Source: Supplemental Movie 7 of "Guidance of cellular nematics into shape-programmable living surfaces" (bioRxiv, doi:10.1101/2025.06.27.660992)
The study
The authors grow NIH-3T3 mouse fibroblasts on soft elastomer (about 3 kPa) printed with fibronectin line patterns that set cell orientation and the positions of topological defects, points where alignment is lost. They measure forces in these layers and study detached layers.

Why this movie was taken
A pulse of laser ablation is used to probe mechanics in an elliptical layer patterned with two +1/2 defects. In the paper, cuts are made between the defects, perpendicular to cell orientation, at the centre or the boundary of the pattern; the final frame shows a cut across the centre. Left: bright-field view of the cells. Right: epifluorescence (yellow) of a lined ellipse, probably the labelled fibronectin pattern on the substrate, though the caption does not name the label. The right panel is black in the last frame; the text supplied does not explain this. Printed clock 0 to 43 s, 173 frames (about 0.25 s apart if evenly spaced). Scale bar 100 µm.

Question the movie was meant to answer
What happens to the cell layer and to the underlying substrate when the layer is cut, how fast, and where?

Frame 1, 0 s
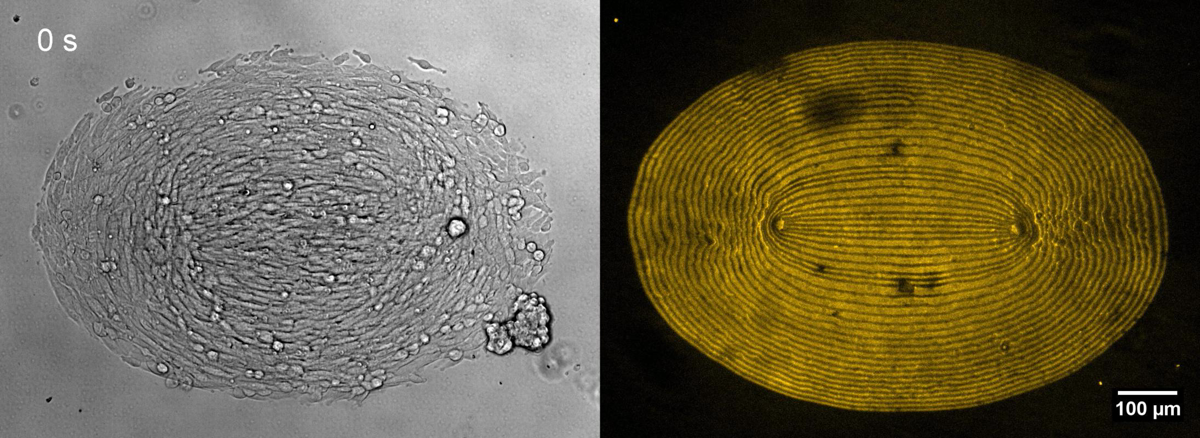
The system is a sheet of NIH-3T3 fibroblasts under its own tension, attached to an elastomer soft enough to deform under cell forces. Fibroblasts contract through actomyosin stress fibres, mostly along their long axis, and integrins transmit that pull to fibronectin. Where neighbouring cells are coupled and aligned, their pulls can add up into tension across the sheet, balanced by the stretched or compressed substrate. The cut will remove that balance locally: recoil of the cells would reveal stored tension, and movement of the fibronectin lines would show how much of it the substrate was carrying.

For now the layer is intact. Spindle-shaped cells fill the ellipse and follow the printed guidance, running along the long axis between the two +1/2 defects and curving around them at either end. Scattered rounded cells, perhaps dividing, dying or loosely attached, and a clump at the margin interrupt the otherwise continuous sheet.

The presumed fibronectin lines are smooth between the defects but wavy beyond them, most irregularly beside the right-hand one. This suggests that the cells are already compressing or buckling the substrate there, although printing flaws could look similar. One frame cannot measure tension; the relaxation after cutting is the test.

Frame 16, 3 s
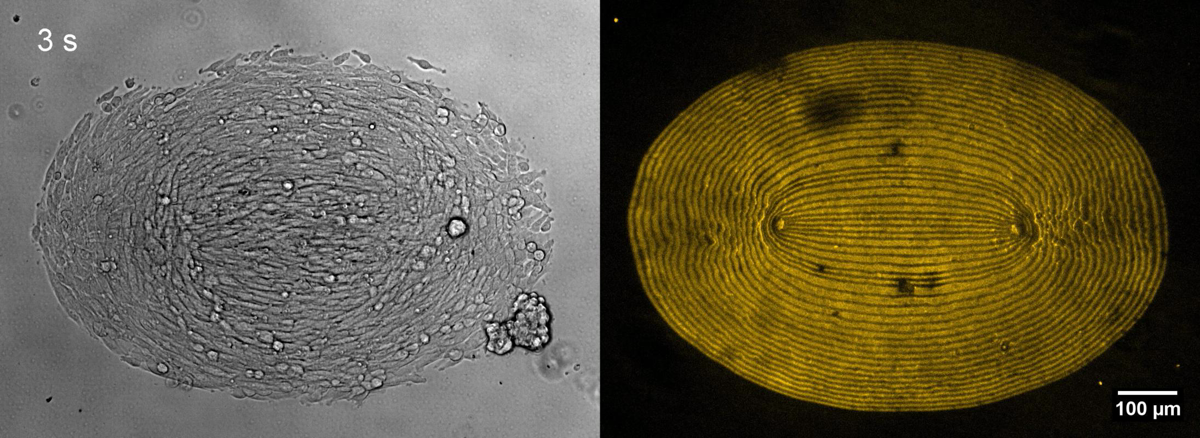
The sheet is still uncut, and its forces appear balanced on this timescale. Over 3 s the cells, the rounded cells among them and the presumed fibronectin lines keep their positions, with no gap or recoil. Cell edges gain contrast toward the outer left margin, but without displacement, so a small focus shift explains this better than a change in cell shape.

This stillness is expected. Fibroblasts typically crawl at well under a micrometre or so per minute, and myosin-driven remodelling of stress fibres usually takes minutes, so contraction can hold a steady load while nothing visibly moves. The interval therefore serves as a baseline: displacement of many micrometres within seconds after the cut would point to release of stored elastic tension rather than migration. The wavy lines beyond the defects also persist unchanged, which fits a sustained substrate deformation but still does not exclude a printing flaw.

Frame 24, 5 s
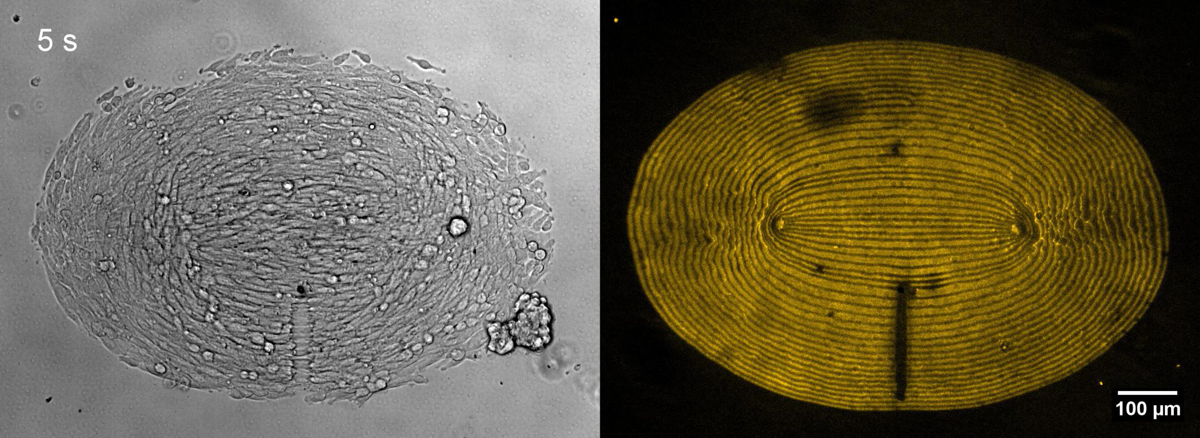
The laser has severed a radial strip of the sheet at about 4 s, from partway out from the centre to near the margin, across the aligned fibroblasts and therefore across the stress fibres presumed to carry their tension. The layer was under tension: cells are already recoiling on both sides, by about 9 µm some 115 µm from the cut and about 4 µm at 280 µm, all within a second or so and away from the strip. That is far too fast for crawling. The cells are parted by a straight gap roughly 20-30 µm wide, crossed by a few threads.

The elastomer recoils too. As the glare clears, marks in the presumed fibronectin pattern about 110 µm from the cut have moved outward by nearly 8 µm, and lines near the outer ends by 1-2 µm, while the defect cores shift by less than 1 µm and the opposite half stays still. The cells had therefore been holding the soft substrate deformed, and the release is greatest in the cut flank. The lines are also interrupted along a track about 25 µm wide. Whether the pulse slit the elastomer or only destroyed label over a strip that then stretched is unclear.

The dark, shrinking body at the inner end is probably a laser-made bubble dissolving. Intact cells across the centre and opposite half probably still bear load.

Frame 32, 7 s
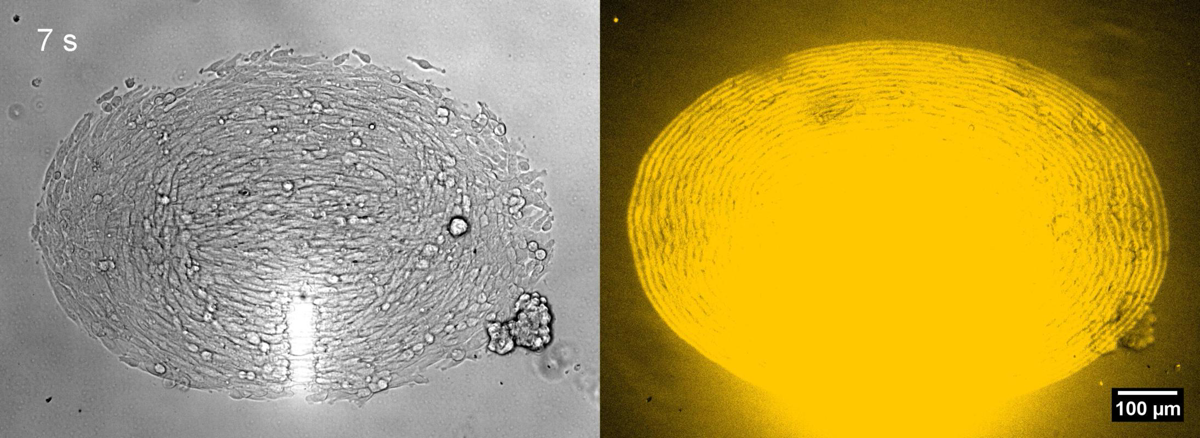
The cut fibroblasts retract a little further from the laser track before a second pulse begins along the same strip at about 7 s. Their gap widens from roughly 20-30 to 40 µm within about 2 s, and cells some 115 µm away on either side drift another 3-4 µm outward, mostly in the first second. This decelerating motion fits severed stress fibres and detached cell ends shortening elastically against drag and remaining adhesions. Some damaged cells may also be lysing or peeling away.

The substrate has nearly finished responding to the first pulse. Before glare hides it, marks in the presumed fibronectin pattern about 110 µm from the cut creep outward by just over 1 µm more, to about 9 µm in all, and the defects and outer lines change by only a fraction of a micrometre. Most of the elastomer's motion therefore came with the pulse itself, whereas cells close to the cut keep moving and are now slipping past the surface beneath them.

The interrupted track stays about 25 µm wide. Because the pattern on its two sides has been displaced in opposite directions, some of that width must be surface that has been pulled apart, stretched or split, rather than lost label alone.

The dark body at the inner end almost vanished, supporting a dissolving bubble. Glare now hides most of the substrate response to the second pulse.

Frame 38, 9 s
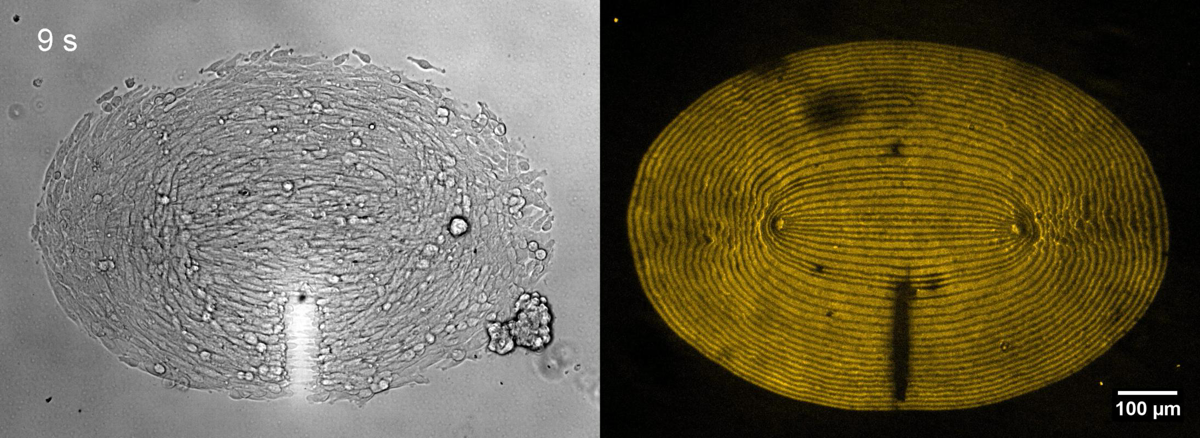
The cut fibroblasts keep drawing back along their long axes, and the substrate beneath them recoils a little further with them. During the second pulse their gap widens gradually from about 40 to 50 µm with no sudden jump. Cells about 50 µm from the cut move 3-5 µm, those at 115 µm nearly 3 µm and those at 280 µm about 1 µm, so the motion fades with distance but is not confined to the edge. Repeated ablation may have removed more cell material, but elastic shortening of newly severed stress fibres, slowed by adhesions and viscous drag, probably contributes.

With the glare gone, marks in the presumed fibronectin pattern about 110 µm away have shifted outward by another 1-2 µm, to some 9-10 µm in total. The defect cores have moved only about 1 µm since the start, and the opposite half not at all, so the release remains centred on the cut flank.

The track is now roughly 35 µm wide, up from 25 µm. Further spreading of the surface on either side probably accounts for part of this; the rest may be additional loss of label. The wavy lines beyond both defects persist in shape. Intact cells across the centre and opposite half still bridge the ellipse and probably hold the rest of the deformation.

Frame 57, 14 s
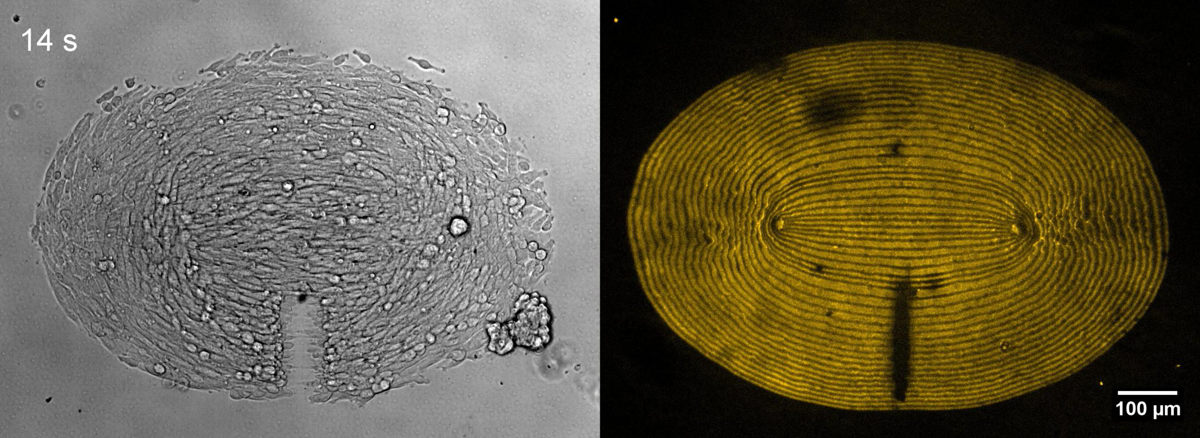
The cut fibroblasts keep recoiling with the laser off, so the gap is now growing through the cells' own mechanics rather than fresh ablation. Between the second pulse and 14 s it opens from about 50 to 65-70 µm, fastest in the first second or two and then slower. That decay fits severed stress fibres shortening against drag and remaining adhesions, with weakened adhesions probably letting go; single stress fibres cut by laser likewise retract toward a plateau (PMC4559901). A contribution from damaged cells shrinking remains possible.

The gap stays nearly parallel-sided and its inner end does not tear onward. Cells about 115 µm away creep another 2 µm, while those at 280 µm have stopped. Faint streaks and stubs on the bared floor are probably cell remnants or retraction fibres.

The substrate has also stopped: marks in the presumed fibronectin pattern beside the cut move by only about half a micrometre over these 5 s, holding the outward displacement of 9-11 µm they gained with the pulses, and the track stays about 35 µm wide. The cells are therefore now sliding over a nearly stationary surface. The elastomer's release came first and quickly; the slower part belongs to the cells and their adhesions. The new dark body at the inner end persists, suggesting debris or a longer-lived bubble.

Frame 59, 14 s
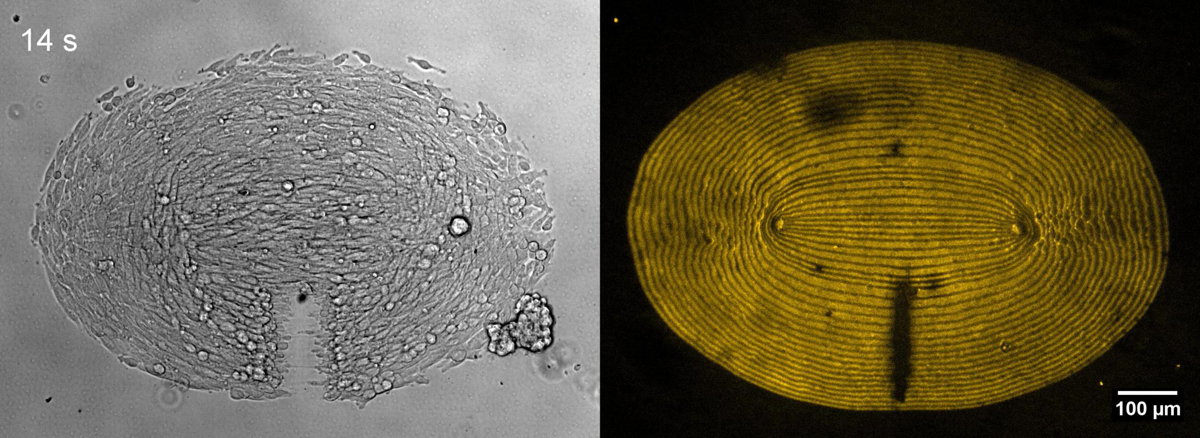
The cut fibroblasts appear to recoil in a step: their gap opens from about 70 to 85-90 µm while the printed clock stays at 14 s. Cells near the edges move some 7-10 µm on each side, those at 115 µm about 3 µm, and the edges look more bunched and rounded. Nothing suggests fresh ablation.

This is most likely slow recoil that went unrecorded. The fluorescence image is black for one frame across the whole field, then returns slightly brighter, and the cells reappear in new positions, all of which suggests one recording ending and another starting after an unknown pause. The step therefore should not be read as a sudden slip, and the clock does not give its duration. Severed cell ends had been creeping back just before it, so weakened adhesions letting go during the pause would be enough.

Across the same break, the substrate moves much less: marks beside the cut shift outward by about 0.5-1 µm and the defect cores by about half a micrometre, with the track widening from about 36 to 38 µm. Most of this extra cell retraction is thus sliding over the surface rather than further release of the elastomer. The inner end of the gap hardly advances, so the intact centre probably still carries load, along with adhesions elsewhere.

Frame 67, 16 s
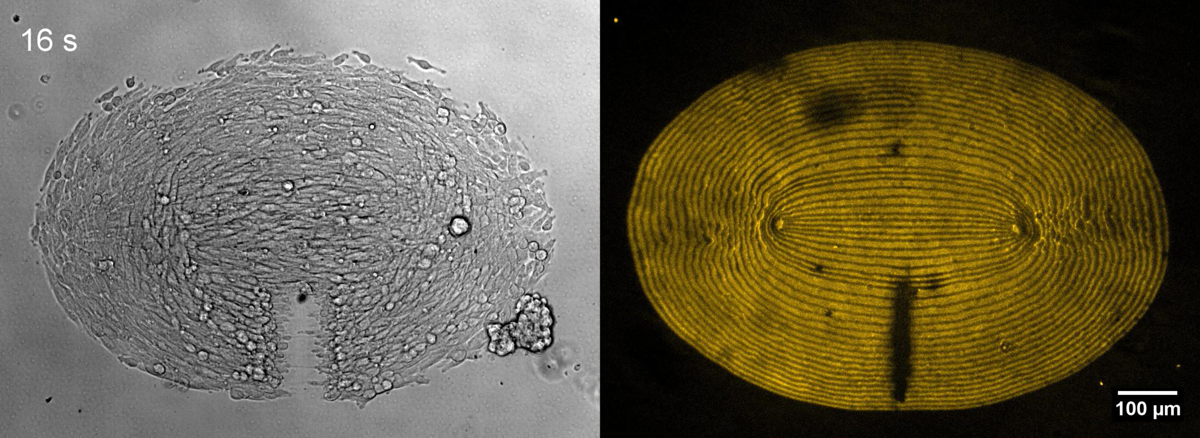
The cut fibroblasts have reached a near-standstill. Over about 2 s their gap stays roughly 80-90 µm wide, and cells beside it move by no more than a few tenths of a micrometre. Severed stress fibres have probably given up most of their quickly released elastic tension, leaving the remainder balanced by adhesions and neighbouring cells.

This pause bears on the preceding step. At so slow a rate, another 15-20 µm of retraction would take well over a minute, and a real slip would be expected to tail off rather than stop dead. Together with the black frame, that makes an unrecorded interval between two recordings the better explanation.

The substrate is still as well, but displaced: the presumed fibronectin pattern beside the cut holds about 11-12 µm outward of where it began, the outer ends of the ellipse 1-2 µm and the defects about 1.5 µm, while the opposite flank has not moved. The partial cut has thus unloaded the elastomer mainly in its own flank. The uncut centre and opposite half, where cells and surface keep their original positions, probably still carry tension.

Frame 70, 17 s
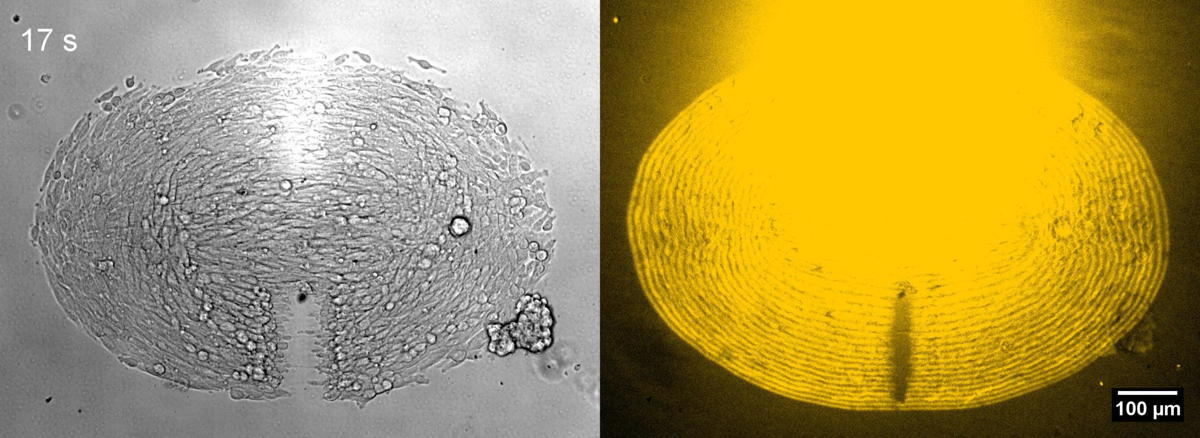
The laser now strikes the opposite half of the sheet, along a strip from the outer margin toward the centre and in line with the first cut. It thus targets fibroblasts that probably carry much of the remaining load. A small dark body, probably a laser-made bubble, appears at the strip's inner end and has shrunk to a speck by the current frame, much faster than the lasting one at the first cut.

The layer is already giving way. Cells about 150 µm from the strip shift outward by 2-2.5 µm on each side within roughly half a second, in opposite directions, so this half too was under tension along the cells' long axes. Glare hides the strip itself, so no open gap can be seen and whether every cell is severed is unclear. If the cut is complete, only a bridge of roughly 170-190 µm across the centre still links the two ends, and tension should concentrate there.

That bridge looks intact, and the first gap stays about 80-90 µm wide, so the second cut has not visibly reopened the first. The presumed fibronectin lines that remain visible toward the outer ends show no shift large enough to judge in one glaring frame, and the substrate near the cut and both defects is obscured.

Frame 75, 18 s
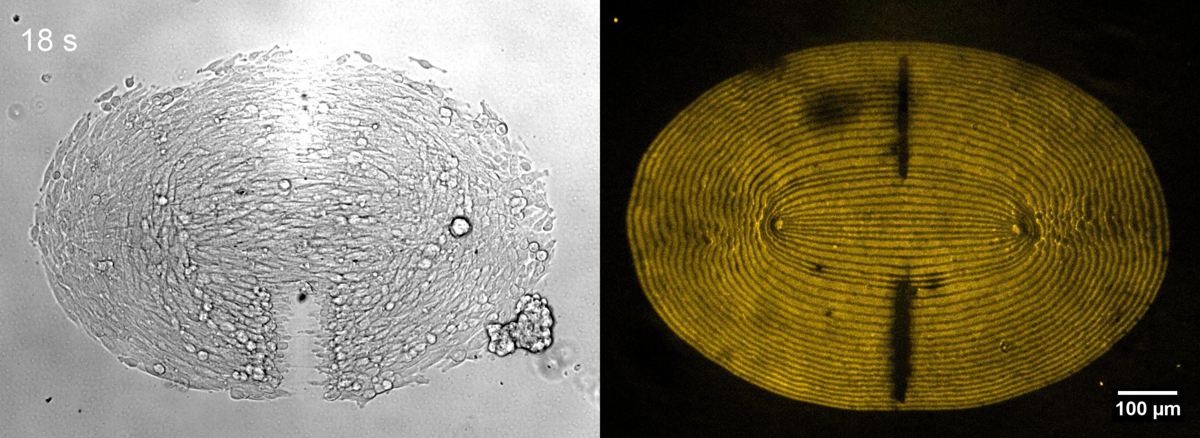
The second pulse has ended, and both the cells and the elastomer in this half have recoiled. As the fluorescence glare clears, marks in the presumed fibronectin pattern about 110 µm from the new cut have moved outward by roughly 6 µm in a little over a second, the wavy region beyond each defect by 1-2 µm and the defect cores by about 1 µm, all away from the cut. Cells some 150 µm away have moved about 6 µm too. At that distance cells and surface travel together, which shows that the fibroblasts had been holding the soft substrate deformed here as well.

The pattern shows a new interruption about 25 µm wide and 190 µm long, in line with the first. The pulse therefore reached the patterned surface, though whether all the fibroblasts above it are severed is less certain. Small dark bodies along the strip are probably bubbles or debris. Brightness in bright field still blurs the new cell edges, and no wide gap is evident yet.

The central bridge of aligned cells stays continuous, the first gap does not visibly widen, and the lines across the bridge run smoothly. The wavy lines keep their shape while being carried outward. The bridge and remaining adhesions probably still hold part of the deformation.

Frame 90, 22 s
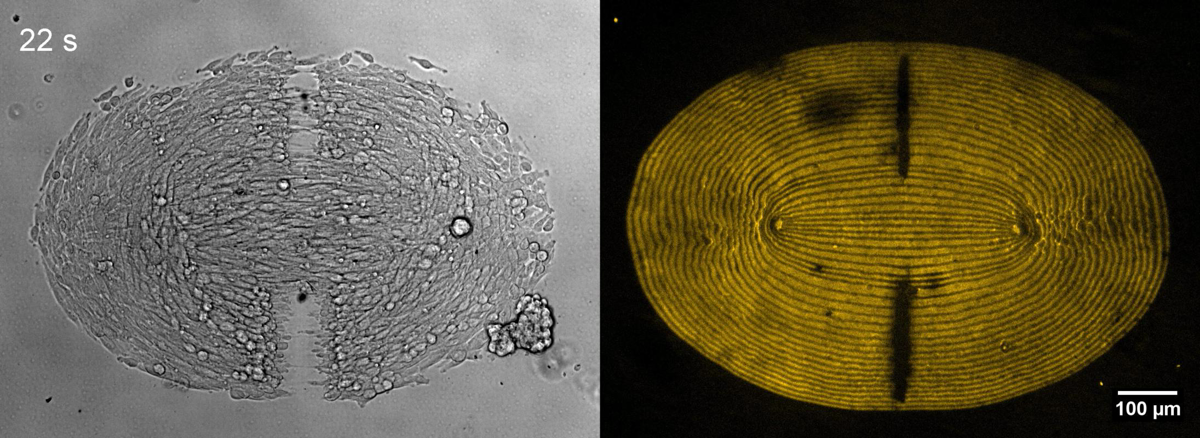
The second set of cut fibroblasts is now recoiling openly, confirming that cells in this half were under tension. As the glare fades, a cell gap of roughly 25 µm appears and opens to 45-50 µm by 22 s, mostly in the first 2 s and then more slowly. With no sign of a further pulse, this decay again fits severed stress fibres shortening elastically against drag and adhesions, though damaged cells may also be shrinking.

Severing is incomplete: thin strands still cross the gap, a spindle-shaped cell spans its outer end, and cells remain over the inner end of the interrupted track. The central bridge is probably nearer 200 µm wide than the length of interrupted pattern alone would suggest. It does not tear, and the first gap stays about 80 µm wide.

The substrate goes on relaxing while the cells do. Marks beside the cut reach about 9-10 µm of outward displacement, up from about 6 µm at 18 s, again mostly early, and the region beyond each defect drifts by another half micrometre or so. Cells about 150 µm away have also moved some 10 µm, so away from the edge they largely ride on the elastomer; nearer the cut they move farther than it and must be slipping. The track is about 27 µm wide. The bridge and adhesions probably hold back further release.

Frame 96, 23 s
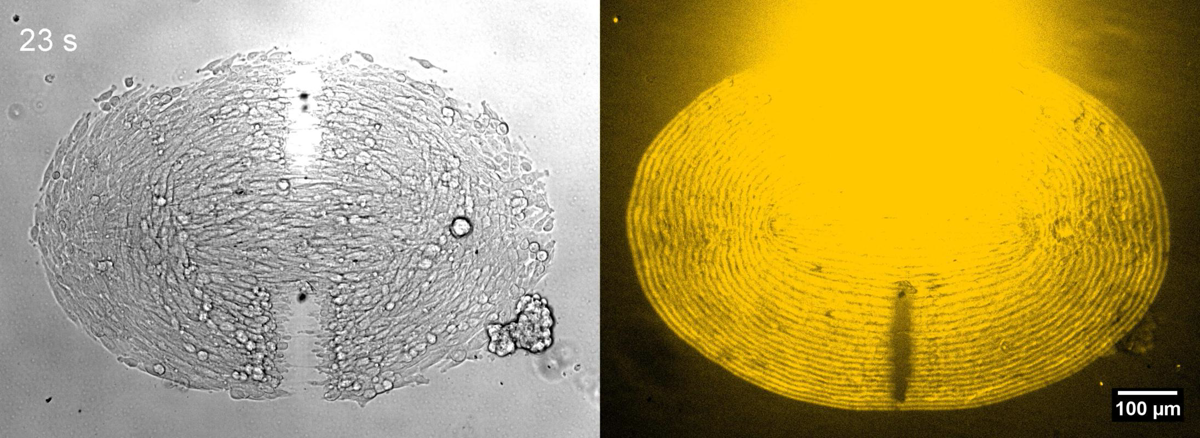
The laser strikes the second strip again from about 22 s, probably to sever the strands and cells that the first pulse there left bridging the gap. This repeats the two-pulse sequence used on the opposite half. Whether the remaining links have now parted is unclear: glare covers the strip and its inner end, so any widening beyond the earlier 45-50 µm cannot be separated from brightness spreading over the cell edges. Cells about 150 µm away on each side slide outward by another micrometre or so, a small response compared with the first pulse, as expected if most of the tension here had already been released.

Elsewhere the system holds still. Aligned fibroblasts still span the centre with no visible tear, and the first gap stays about 80 µm wide with its bunched edges in place. Cutting the residual links, if it has happened, has not shifted enough load to move cells there. Around the right-hand defect, the presumed fibronectin lines that remain visible keep their wavy course, and lines near the outer ends do not move during the pulse. The substrate beside the strip and between the defects is hidden, so local relaxation there cannot yet be judged.

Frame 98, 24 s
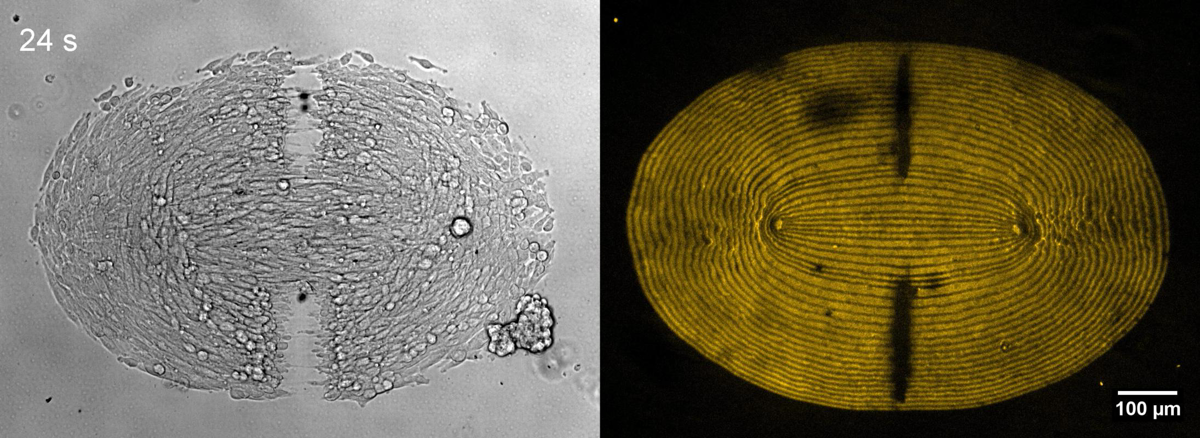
The second set of cut fibroblasts has parted further. As the pulse ends and the glare clears, their gap measures roughly 60-70 µm, against 45-50 µm before this pulse. The glare hid the edge motion, so fresh ablation of cell material and elastic shortening of newly severed fibres cannot be separated, though the two-pulse response resembles that of the first cut. Most of the strands left by the earlier pulse are gone, but a thin cell or remnant still appears to span the outer margin and a few threads persist near the inner end.

The substrate has given way slightly more beside the cut. The presumed fibronectin pattern 110 µm away has moved outward by another micrometre, to about 10 µm in all, and by perhaps 3 µm nearer the strip, while the defects and outer ends shift by only 0.2 µm or less. The track widens from about 27 to 34 µm, roughly what the spreading of its two sides would produce, so the surface under the strip is being stretched or split there and not merely losing label. Lines running straight up to it do not exclude either.

Aligned cells still form a continuous central bridge, roughly 170-190 µm wide, which, with adhesions, probably continues to hold the two ends together.

